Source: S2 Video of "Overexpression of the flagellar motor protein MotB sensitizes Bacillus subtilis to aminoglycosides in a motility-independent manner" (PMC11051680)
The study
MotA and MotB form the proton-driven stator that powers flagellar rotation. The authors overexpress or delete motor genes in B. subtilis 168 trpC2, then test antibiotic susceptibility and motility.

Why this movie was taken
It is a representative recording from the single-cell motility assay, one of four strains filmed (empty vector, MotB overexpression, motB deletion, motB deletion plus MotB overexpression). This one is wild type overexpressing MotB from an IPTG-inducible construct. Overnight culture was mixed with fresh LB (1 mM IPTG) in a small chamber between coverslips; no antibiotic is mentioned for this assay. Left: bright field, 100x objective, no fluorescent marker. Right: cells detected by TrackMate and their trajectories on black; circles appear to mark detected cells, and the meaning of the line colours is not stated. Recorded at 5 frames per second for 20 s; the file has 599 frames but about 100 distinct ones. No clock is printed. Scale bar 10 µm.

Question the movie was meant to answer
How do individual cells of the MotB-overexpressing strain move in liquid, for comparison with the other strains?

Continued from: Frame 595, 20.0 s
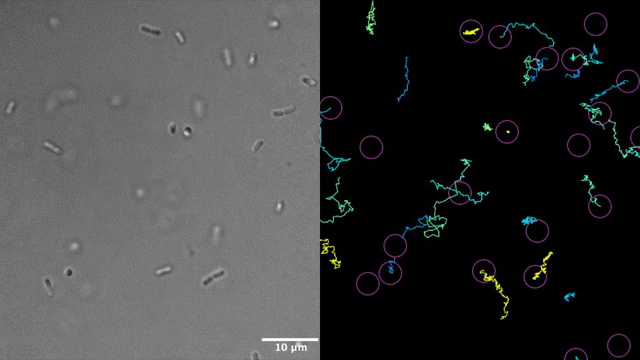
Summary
*Bacillus subtilis* normally swims when proton flow through MotA–MotB stators turns its flagellar motors and the bundled filaments push the rod forward. Here IPTG induces extra MotB without matching MotA. The suspended cells mostly jiggled, tilted and drifted from 0.0 to 20.0 s, and none made a sustained run. Steps up to about 1 s matched diffusion of a 2–3 µm rod (about 0.25–0.3 µm²/s), in differing directions, and many cells moved in depth. Over several seconds, though, displacement grew faster than diffusion allows. One central cell stayed stuck, and its neighbour stayed within about 1 µm.

A few cells did more. A wanderer left of centre went about 14 µm net from 2.0 to 11.4 s, where diffusion would give about 3 µm; it moved about 2.5 µm fairly straight by 6.9 s and jumped over 2 µm in 0.2 s near 13.5 s, but no run followed. Sideways travel (11.9 s), tipping and local flow weaken propulsion as the only explanation. A lower-left rod turned mostly one way from 17.0 to 19.6 s, then tilted back by 20.0 s.

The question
Individual MotB-overexpressing cells mainly reorient and wander, with no sustained swimming; some keep a direction for seconds at only 1–3 µm/s. In other work *B. subtilis* runs at about 19 µm/s in liquid (PMC7298715). Bright field from 0.0 to 20.0 s shows this best, as in the first 2.4 s and the small, unaligned shifts at 12.3 and 20.0 s. The same measurement in the companion films shows no sustained run in the empty-vector strain either, and similar persistence there, so this recording gives no sign that surplus MotB slows cells. The *motB* deletion strain shows no persistence and moves at most about 5 µm in 5 s, against about 14 µm here; the deletion strain carrying MotB regains it. That pattern suggests weak, MotB-dependent propulsion, but one film per strain, local flow and the longer or paired deletion cells leave it unproven. Paths omit depth and some detected cells. Strain 168's *swrA* defect, which reduces swimming (PMC3874003), or culture state could explain slow movement in all strains.

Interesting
1. Some cells keep their direction over 1–5 s without a run (6.9 s; the wanderer's 14 µm). Motors might give weak thrust, or very local flow might carry cells. Confidence is moderate that the travel exceeds diffusion, low for its cause. Tracer beads in the same chamber, a proton uncoupler and a flagellin deletion, filmed faster, would test this. Quick turning with little travel (3.8 s) may be weak torque or thermal tumbling.

2. The stuck cell and its confined neighbour differ from the freely drifting cells. They may adhere to the glass through flagella or the cell wall; confinement is clear, its cause unknown. Passivated glass and flagellin-deleted cells would separate these.

3. Some rods look waisted (low centre, 11.9 and 20.0 s; top, 14.9 s), suggesting late division or delayed separation. In other work SigD drives both flagellar genes and separation autolysins (PMC13277317), so low SigD could link pairing with poor swimming. Confidence is moderate for the pairing, low for the link. Membrane dye, a *hag* reporter and motility scored per cell would test it.

